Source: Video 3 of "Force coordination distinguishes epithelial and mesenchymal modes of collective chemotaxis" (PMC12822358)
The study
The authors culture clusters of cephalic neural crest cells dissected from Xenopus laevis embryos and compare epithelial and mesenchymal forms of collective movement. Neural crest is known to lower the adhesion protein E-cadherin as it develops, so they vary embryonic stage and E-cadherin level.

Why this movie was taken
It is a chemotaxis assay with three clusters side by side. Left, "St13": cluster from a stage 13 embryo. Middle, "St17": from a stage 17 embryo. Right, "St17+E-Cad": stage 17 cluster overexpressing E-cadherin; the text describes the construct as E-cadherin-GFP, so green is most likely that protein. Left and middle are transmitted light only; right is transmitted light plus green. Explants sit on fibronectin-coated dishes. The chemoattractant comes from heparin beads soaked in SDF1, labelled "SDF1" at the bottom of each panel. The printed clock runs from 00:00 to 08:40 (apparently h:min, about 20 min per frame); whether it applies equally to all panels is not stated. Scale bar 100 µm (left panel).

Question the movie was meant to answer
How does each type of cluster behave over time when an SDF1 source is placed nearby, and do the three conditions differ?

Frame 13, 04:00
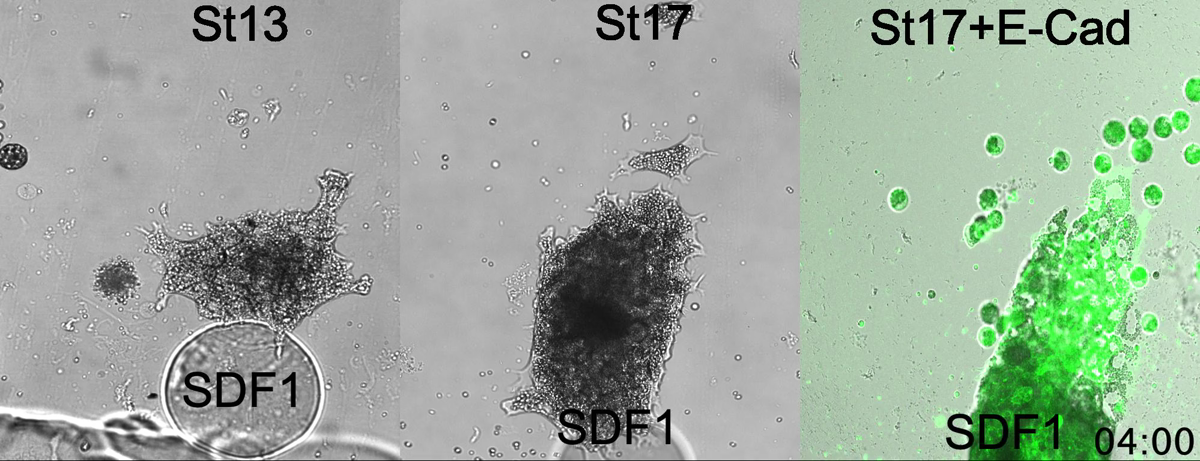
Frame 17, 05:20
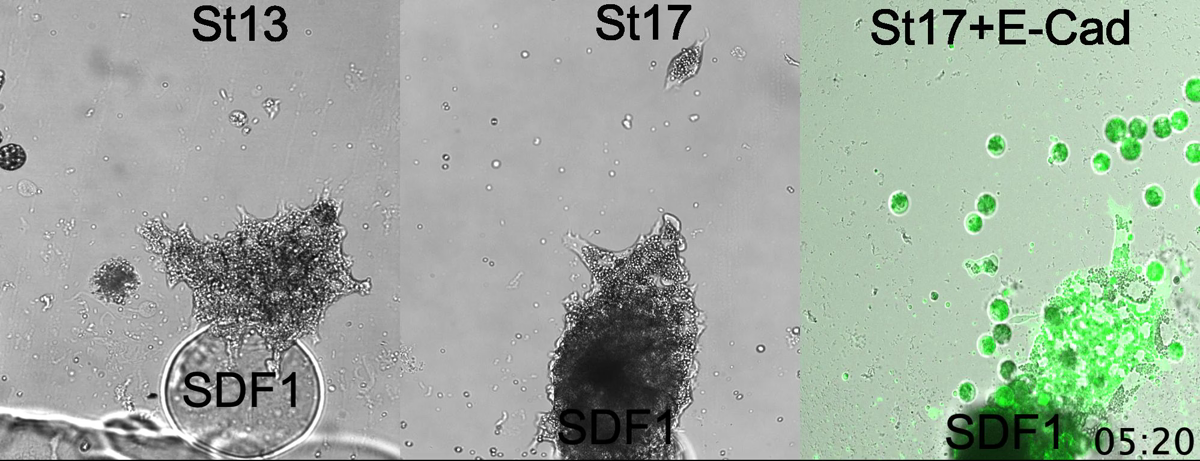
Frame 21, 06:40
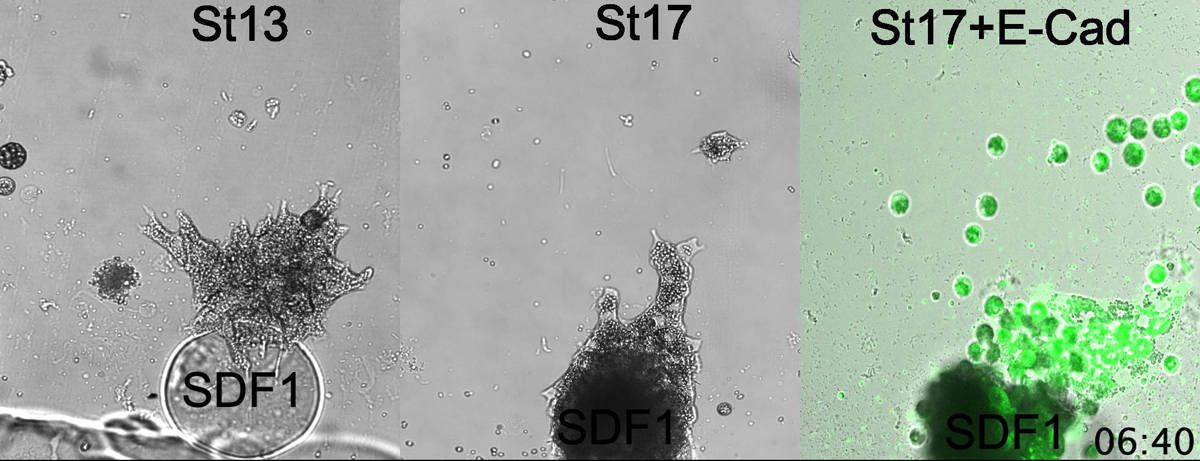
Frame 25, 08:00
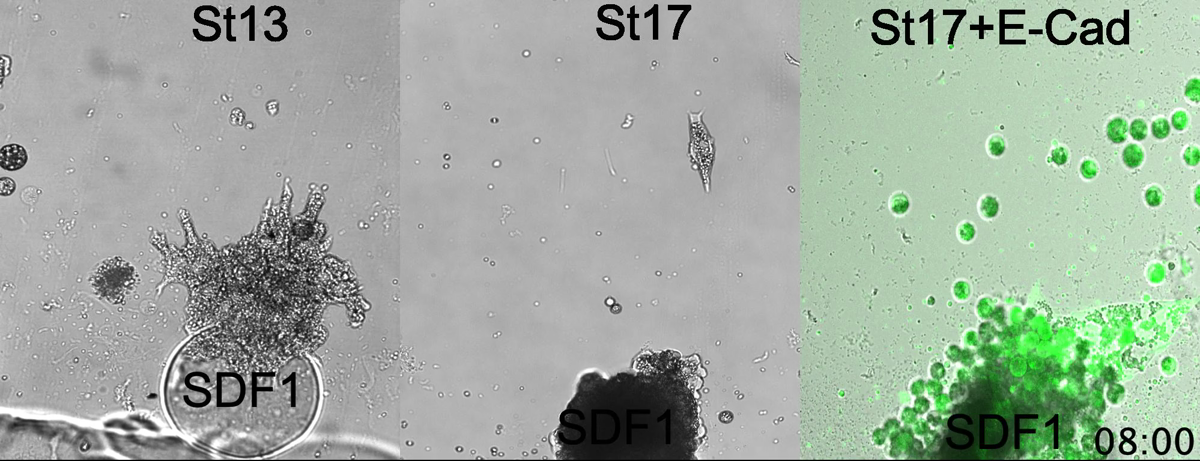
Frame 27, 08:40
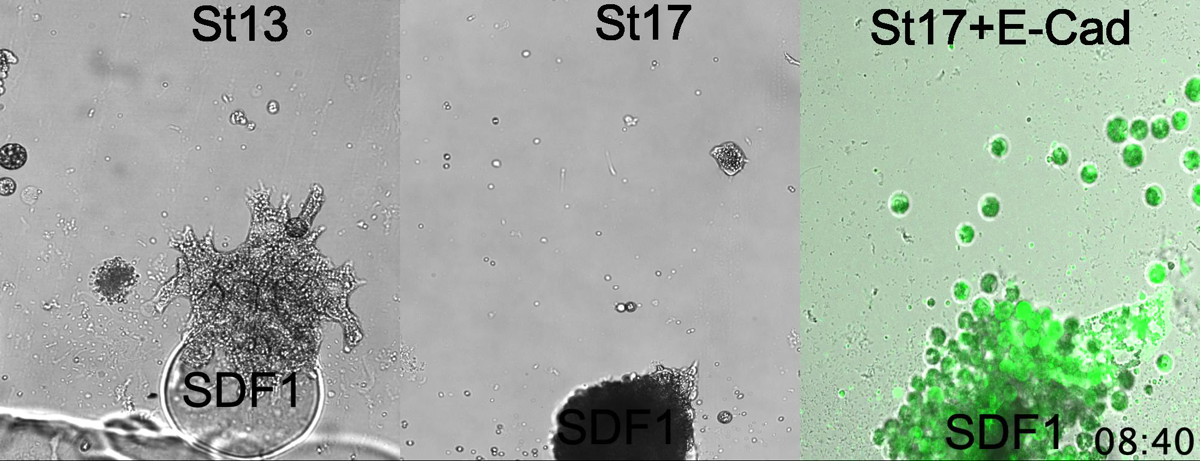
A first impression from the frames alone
The cluster with extra E-cadherin ends as a looser heap than the St17 cluster. More E-cadherin should raise cohesion and compact an aggregate (established expectation). Here, from 07:00, the overexpressing cells become individually visible spheres that spread sideways around the bead, whereas the St17 mass is a dark dome with a smooth edge by 07:40-08:00. Inference: the overexpressed protein may not be supporting junctions by then, through internalisation, cleavage, missing catenins or lost cortical coupling. Cell stress could also explain it. Thickness, focus and the different distance to the bead limit the comparison.

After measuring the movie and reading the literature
Extra-adhesive cell cluster ends as loose round cells
One neural crest cluster carrying extra E-cadherin reached the attractant bead as a compact mound but then slumped into a wide pile of round cells, and the movies cannot tell whether the added protein, poor cell health or weak grip on the dish was the cause.

What is missing comes first: there is one E-cadherin cluster at a bead, one St17 partner, and no viability, GFP-only or junction control at late times. Cause therefore cannot be settled.

The observation stands. Neural crest normally lowers E-cadherin before scattering, so restoring it should hold cells together. Yet this cluster's heap widens from 153 to 224 pixels between 04:40 and 08:40, while the St17 heap narrows from 148 to 130, and it ends translucent, with 0.03 dark pixels against 0.67. Round cells are obvious by eye.

The timing needs correcting. Single balls appear from 01:00-01:40, and a spread group rounds up between 02:20 and 03:20 and then stays still. Detected balls rise from 0 to 7 by 02:40 and 20 by 05:20, against 0-2 in St17. The mass itself was a dark dome at 04:40 and 06:40, then became granular. The dome formed and later failed.

Does E-cadherin cause it? The movies disagree. Heap or crumble is seen in 1 of 2 E-cadherin clusters; the other, without a bead, stays together to 06:00. Many round cells appear in 1 of 3 plain St17 clusters, also printed in Fig. S1A, so rounding does not require the transgene, but two St17 clusters lack it. Particles increase around both E-cadherin clusters, some rod-shaped in Video 2. They could be microbes or debris, and the Video 2 cluster survives them. Poor health is my leading account at about 55%, an inference.

Weaker grip on the dish is next, about 20%: Scarpa and colleagues found fewer focal adhesions with extra E-cadherin, but normal single-cell motility. The reader's failing-junction idea gets about 15%. Thin green lines, 5.5-11.2 per 10,000 pixels early, fall to 0-3.3 late, but the count is already 2.7 at frame 8 and 10.2 again at frame 16, and saturation rises meanwhile. That is not evidence of internalised or cleaved protein.

Figure 2D prints the pile, but the passages I read do not discuss it; the plotted measures concern travel, and staining was at 3 h. What is left as new is one unexplained slump. The deciding experiment is GFP-only and E-cadherin clusters on beads in one dish, with a viability dye and late 3D staining for E-cadherin, beta-catenin and paxillin. If GFP-only clusters slump too, it is a culture effect.

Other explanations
1. E-cadherin weakens substrate adhesion, so cells round when idle or isolated: about 20%. For: Scarpa 2015 found fewer, smaller, less dynamic focal adhesions with E-cadherin, and rounded E-cadherin cells in zebrafish. Against: there, single-cell motility was unaffected; detached cells here stop. Several detached E-Cad cells were first spread and motile.
2. The overexpressed E-cadherin stops working at junctions (the reader's idea): about 15%. For: with early junctions as positive control, long thin green ridges per 10,000 unsaturated pixels are 11.2, 7.7, 7.4 and 5.5 at frames 1-6, and 0, 0, 3.3, 1.2 and 0 at frames 20, 22, 24, 26, 27. Against or weakening: the value is already 2.7 at frame 8 and returns to 10.2 at frame 16, so it does not track the collapse; saturation inside the mass rises from 0.11 to 0.22-0.42; late areas are smaller; focus and thickness change. Midpoint-to-body ratios between spheres were mostly below 1, but reached 1.34 and 1.08 in individual pairs and had no matched control. Internalisation, cleavage and catenins are wholly untested.
3. Comparison artefact (earlier arrival, thickness, focus, different explant size and crop): about 10% as the whole cause. By eye the bead is reached about 02:20 against 03:20. At about 5 h 20 after contact E-Cad is granular (07:40) and St17 opaque (08:40), so earlier arrival alone is unlikely; panel times are not shared.

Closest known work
Nearest: PMC4552721 (Scarpa 2015; opened at matching passages). Same: E-cadherin gain in migratory Xenopus neural crest, less dispersion, fewer focal adhesions; rounded E-cadherin cells in zebrafish. Differs: no bead heap, single-cell motility unaffected. Left as new: only the slump of one E-Cad heap at a bead after first forming a dome.
PMC2913244 (Theveneau 2010; opened at matching passages): the SDF1-bead assay; cohesive clusters progressively release single cells. Differs: no E-cadherin gain; no end heap in the passages read.
PMC2791867, PMC2683942 (abstracts only): FLRT3/Unc5B gain dissociates Xenopus embryo cells; different proteins.
PMC4786774 (abstract only): cadherin-11 promotes adhesion of Xenopus neural crest to fibronectin; different cadherin.

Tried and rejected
Hough circles missed most spheres. Outline roughness and solidity are unusable because the crop removes the St17 heap. Template counts work on isolated haloed spheres only, so low counts in Video 1 are not absence. The green ridge test works on early junctions, but late saturation and the high value at frame 16 prevent a junction-loss claim. My earlier particle count used dark objects only; recounted with both contrasts, the rise in the E-Cad panels remains but its link to collapse fails in Video 2. Automatic tracking of the detached St17 cell gave unstable areas and is not used. Repeated frames rejected. Seven literature searches returned no paper whose shown abstract describes such a heap.

